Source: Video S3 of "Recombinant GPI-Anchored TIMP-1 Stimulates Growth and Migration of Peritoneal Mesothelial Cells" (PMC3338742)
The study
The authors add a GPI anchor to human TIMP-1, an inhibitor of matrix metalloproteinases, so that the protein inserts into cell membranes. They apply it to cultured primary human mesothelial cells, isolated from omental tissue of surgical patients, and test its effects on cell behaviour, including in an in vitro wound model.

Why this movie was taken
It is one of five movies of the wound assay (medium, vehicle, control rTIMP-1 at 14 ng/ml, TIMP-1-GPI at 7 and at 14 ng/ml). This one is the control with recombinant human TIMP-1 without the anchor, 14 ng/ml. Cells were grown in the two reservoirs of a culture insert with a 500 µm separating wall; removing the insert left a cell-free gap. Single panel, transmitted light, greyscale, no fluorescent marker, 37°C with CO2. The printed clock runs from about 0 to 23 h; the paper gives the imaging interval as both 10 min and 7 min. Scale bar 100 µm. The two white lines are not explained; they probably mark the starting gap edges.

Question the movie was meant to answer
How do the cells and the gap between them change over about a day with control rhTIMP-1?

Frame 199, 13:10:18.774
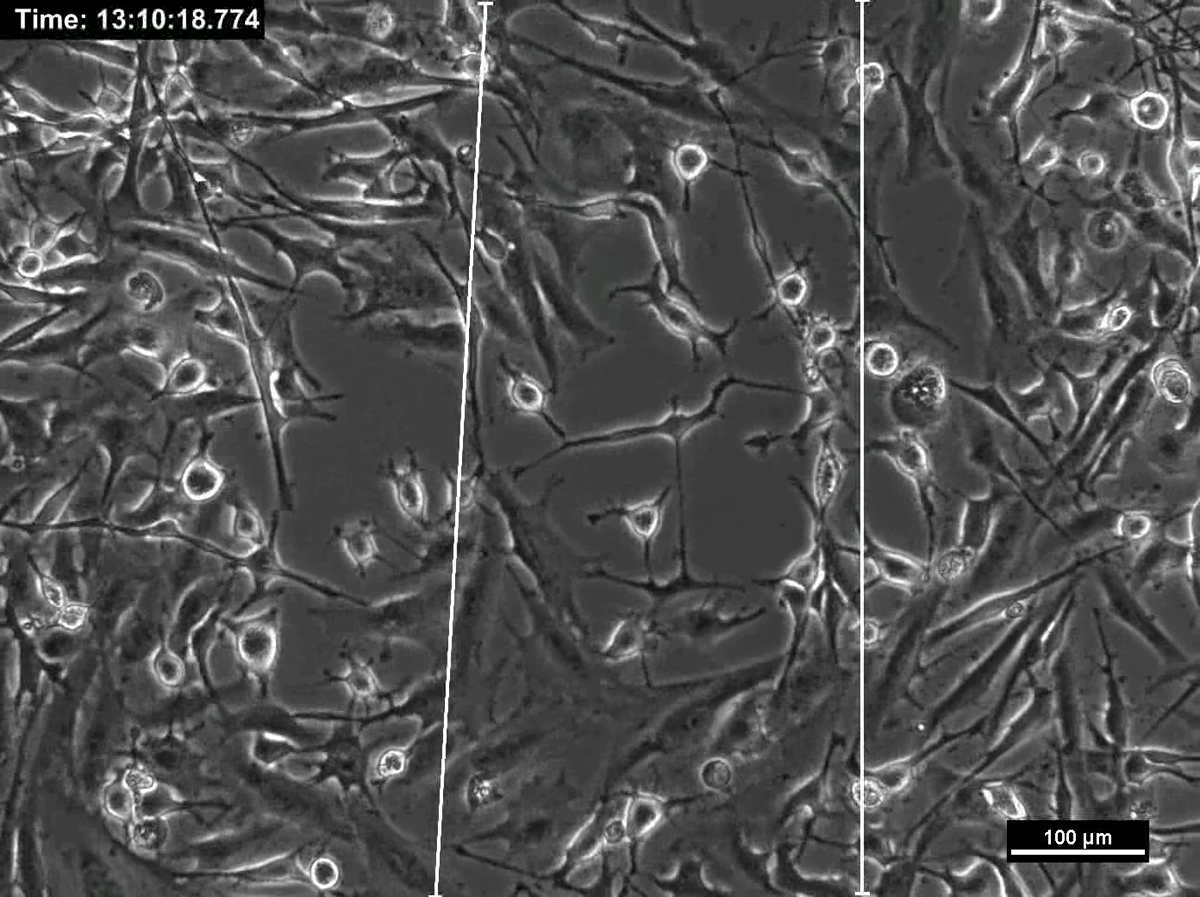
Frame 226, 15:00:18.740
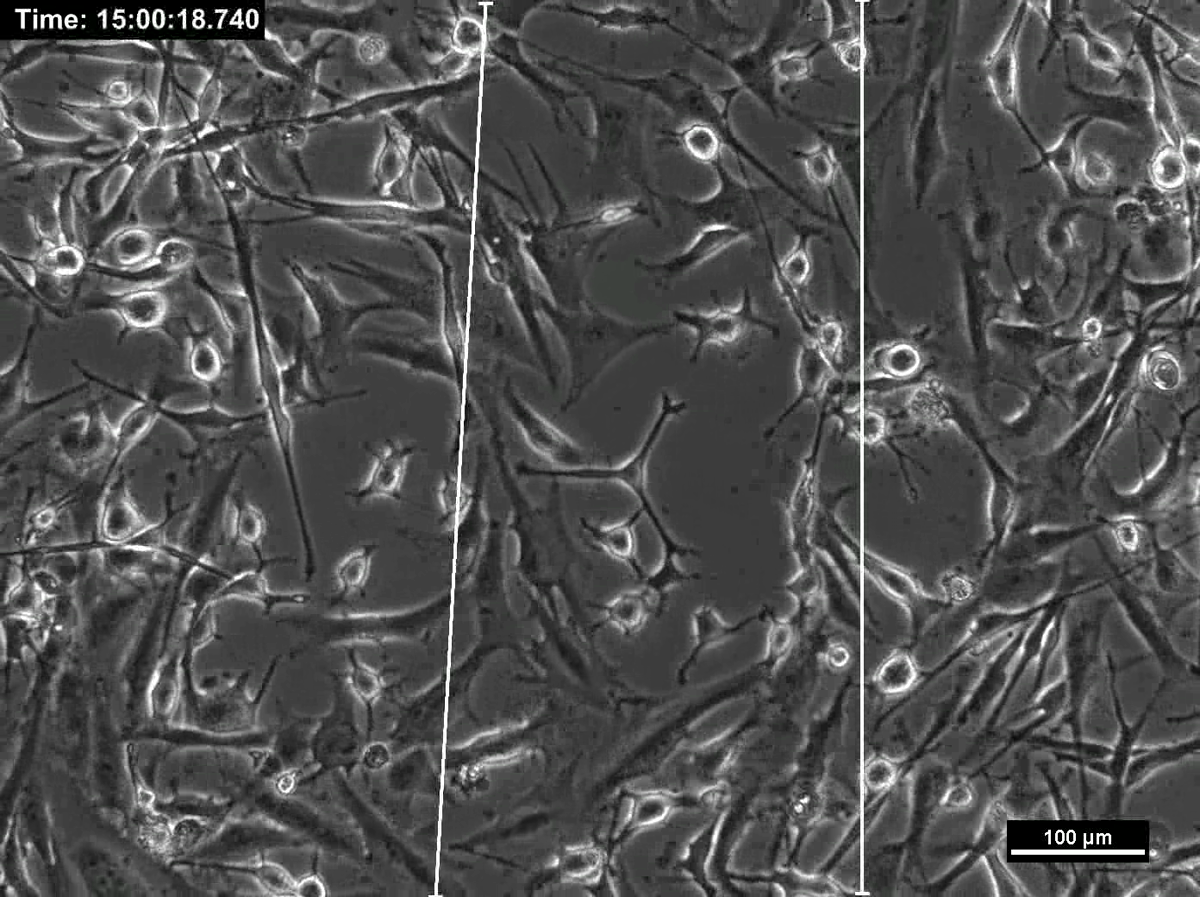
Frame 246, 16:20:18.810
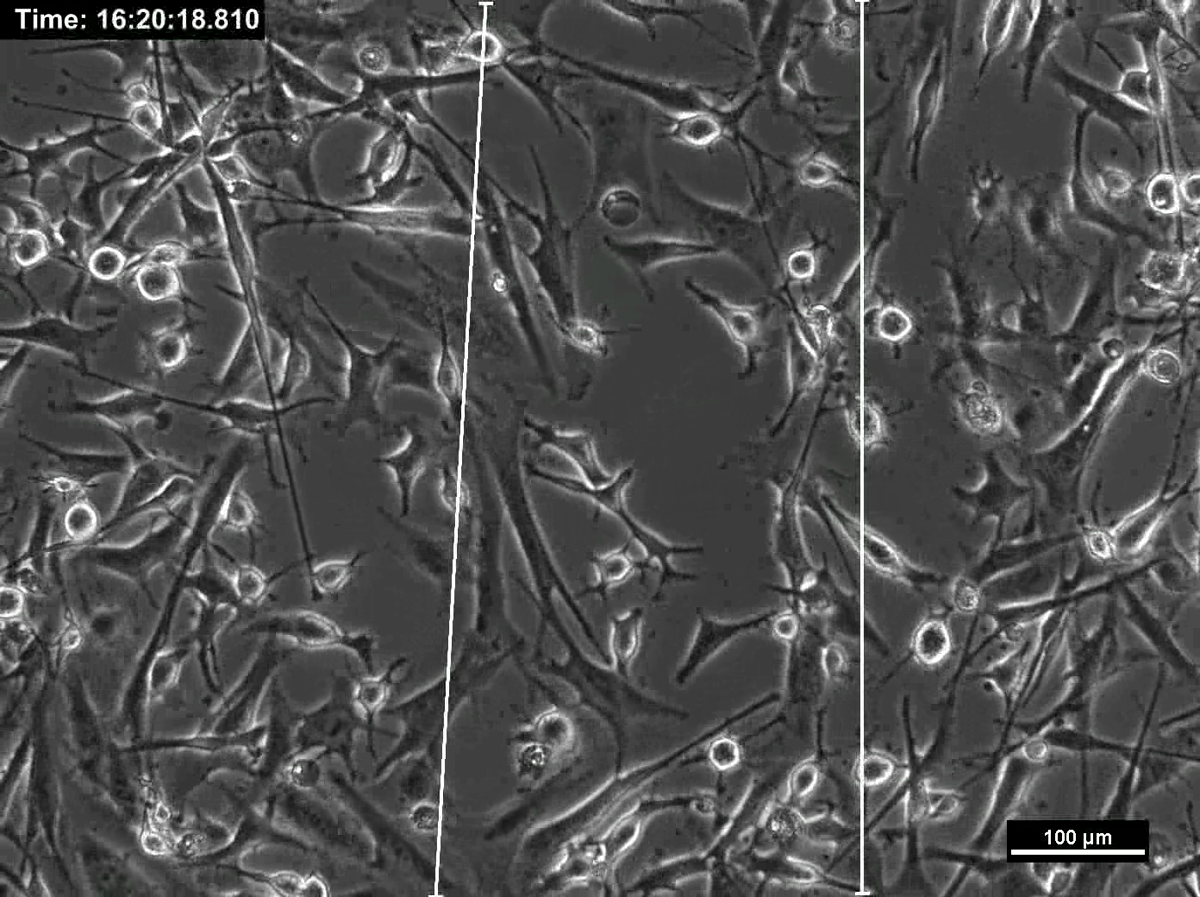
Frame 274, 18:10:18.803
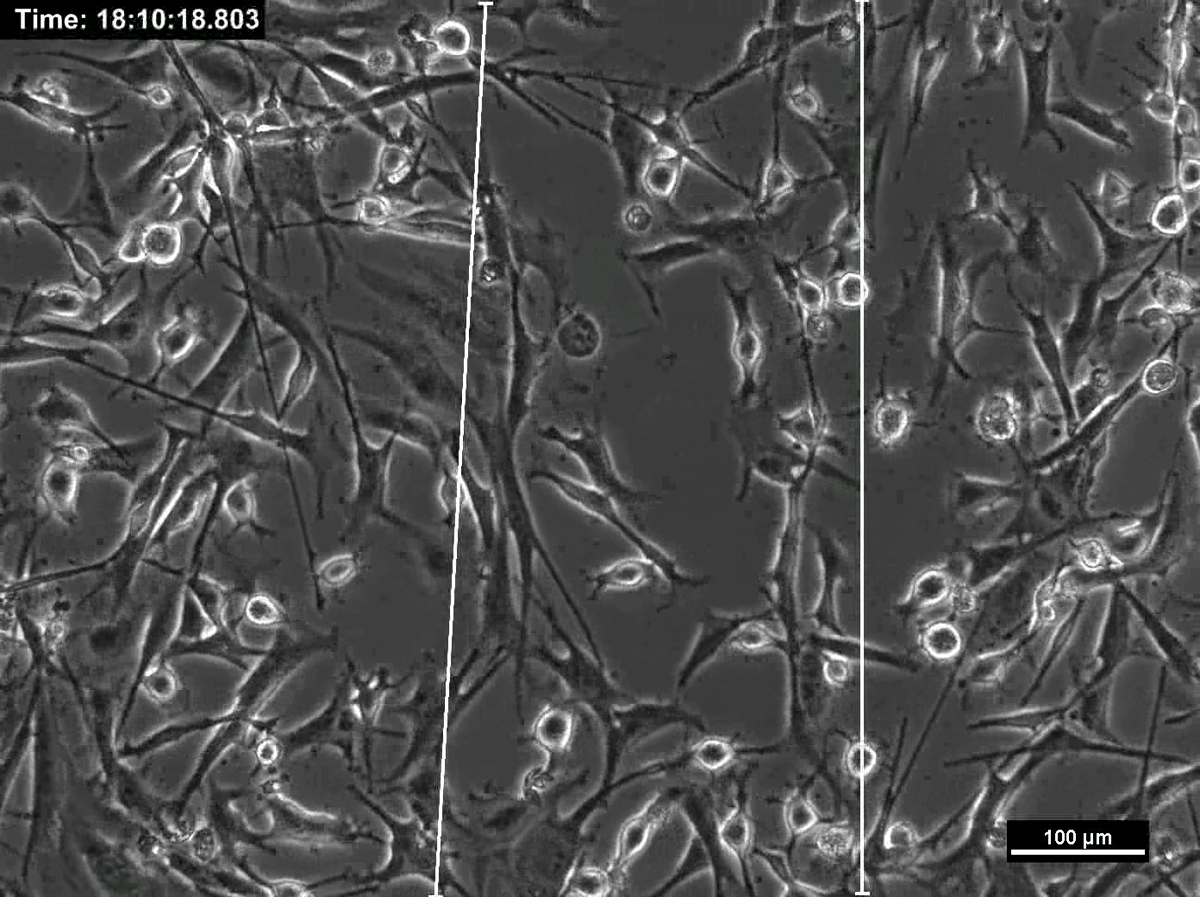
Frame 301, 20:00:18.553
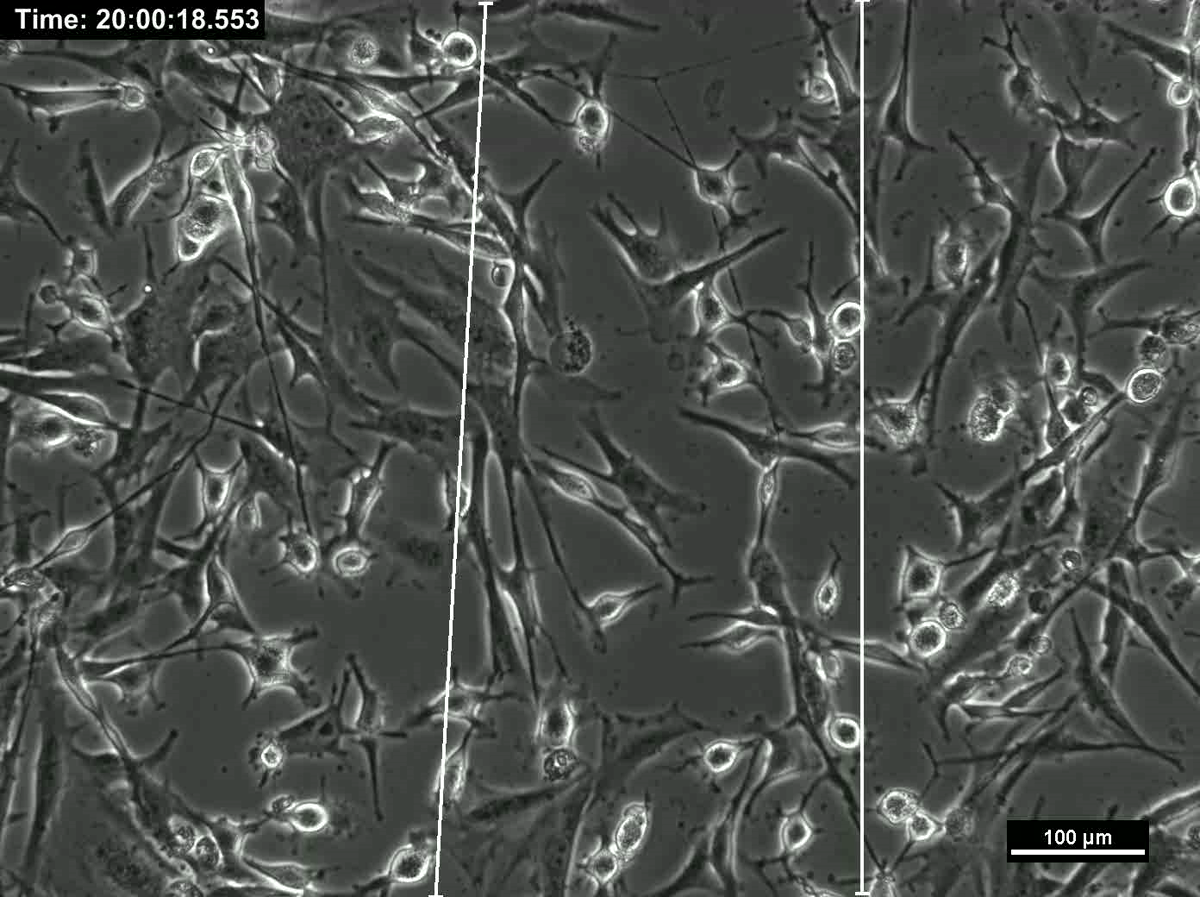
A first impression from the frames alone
A cell body shuttles out, back and out again along one persistent fine process. Seen: at 13:10-15:00 a spindle body lies far out along a thin, straight process. By about 17:40 it has withdrawn to the knot while the process stays stretched over the patch. Between about 20:20 and 21:00 a body is again far out on what looks like the same line, having moved very roughly 100 µm in 40 min (my estimate from the contact sheets), faster than the crawling cells noted earlier. It then drifts partly back by 23:00. The notes describe the first withdrawal but not the return. Established: cells on thin fibres can move in a one-dimensional, saltatory way, and retraction fibres can serve as tracks. Inference: an anchored process or abandoned fibre may be a reusable rail that lets a cell return to ground it lost, so retraction need not be final. The second body could be a different cell using the first one's fibre, which would be just as interesting.

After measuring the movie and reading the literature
A cell body returns along a lasting thread
Once, in a cultured layer of abdominal-lining cells, a cell withdrew along a thin thread that stayed stretched over bare ground, and about two hours later a cell body slid about 140 µm out along the same line in an hour and then drifted roughly halfway back, though the movie cannot show whether it was the same cell.

What cannot be shown comes first: whether the returning cell is the one that withdrew, what moves it, and whether it needs the thread. No label, inhibitor or cutting was used, and the event is single (1 event in this movie; 0 of 4 other movies on sampled sheets).

What is seen: behind the left margin of the retreating mesothelial sheet a spindle-shaped cell stretches from a knot of cells across bare ground. Between about 14:40 and 17:40 its thick part withdraws to the knot, roughly 200 µm by eye, leaving a straight thin process still fixed at its far end. The first reader asked whether a body later comes back on the same process. One does.

I followed the process in every distinct image, one per 10 min. It thins while the body is away: contrast in the low stretch falls from 31 grey levels at 17:40 to 7.5 at 18:40, where one image shows a short interruption, then recovers to 31 by 19:20 and about 50 by 19:40; its position hardly moves. The upper stretch stays well above its control until 19:20. The test is not clean: the middle stretch, and the low stretch from 18:30 to 19:20, do not exceed a side control that other cells had entered, so there continuity rests on the zooms. A break and regrowth remains possible (about 15%). At about 19:40-20:00 a spindle body emerges, moves about 137 µm out by 21:00, at most about 76 µm in 20 min, and drifts 74 µm back by 23:00. The reader's 100 µm in 40 min is right.

Same cell? Identity is lost in the knot, where several cells lie together. Between 20:20 and 20:40 the strand runs straight beside a body that bows away from it, as if they were two objects, which leans towards a cell riding a strand. On the other side, one isolated cell in the medium control moves 60 µm one way and about 97 µm back between its own long processes. Back-and-forth movement therefore does not require rhTIMP-1.

The passages read and Figure 5 of the source paper do not report this. The nearest paper opened describes repeated reversals of bipolar cells on printed lines; another shows cells drawn to ground already visited. What is left as new is one wound-edge example of return along a strand that outlasted a withdrawal.

Verdict: the observation is real and well timed. Use of a pre-existing line is about 75% likely for this event; a reusable rail in general is not shown.

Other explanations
A. A different cell from the knot rode the first cell's strand, about 45%. For: strand and bowed body lie side by side at f306-311; the line continues through the knot on both sides; several cells sit in the knot. Against: identity is lost in the knot, so no direct proof.
B. The same cell moved within or along its own process, about 40%. For: S1 precedent in 1 cell; the cell seemed to taper into the line as it withdrew. Against: the side-by-side geometry.
C. The line broke and a new process regrew on the same path, perhaps over residual matrix, about 15% on its own; it can also overlap A or B. For: minimum contrast 7.5 and local interruption at f281, thickening from f291. Against: the distal part stays in place and the line is seen again in the next image; blocky compression can erase faint detail.
D. Pulling from the far end: a rounded cell reaches the distal end at about f294-301 and stays there as the body launches. One coincidence; a possible cause within A-C, untested.
E. Drift, splice, or a cell merely crossing the line, under 5%. Against: no splice or jump found, and the body follows the line for over 130 µm and part of the way back.

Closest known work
Nearest: PMC3972233 (opened in passages): glioma cells made bipolar on fibronectin lines show back-and-forth movement of the nucleus (C6) or of the whole cell (U87), control median speeds 29-50 µm/h; it cites 'auto-reverse nuclear migration' in glioma and primary fibroblasts. Same: a reversing body or nucleus in a bipolar cell. Differs: printed line, not a strand left after withdrawal into a knot.
PMC8257581 (opened in passages): MDCK cells on 1D tracks oscillate and are drawn to ground already visited through long-lived footprints; cells on tracks conditioned by others also move differently. Same: a used path guides later movement. Differs: substrate footprint, not a visible strand.
PMC9030013 (opened in passages): mesothelioma cells on nanofibres; nanotubes stretch, thin and often break as cells part, and carry small cargo. Differs: cargo, not cell bodies, in the passages read.
Left as new: one mesothelial wound-edge example in which a body comes back along a strand that outlasted a withdrawal.

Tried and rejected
Ridge-following kymograph: readable over bare ground, jumped to neighbours in crowded rows (visible in its own overlays at f296, f336, f346), so body positions come from a seeded halo fit, which is not blind. Automatic width for the first body's front: only partly usable. Halo fits for f296 and f299 hit the edge of the search range and were not used. Ridge contrast against a side control: passes in the upper window while the body is away, fails or is uninformative in the middle window and in the low window at f279-f291. Image repeats, splices and drift rejected as causes. Other movies checked on sampled frames only. A second line on the right-hand margin of the main movie: cells sit along it, no clear out-back-out cycle. Eight literature searches; three gave the papers opened, and a search for the 'auto-reverse' paper itself did not find it.

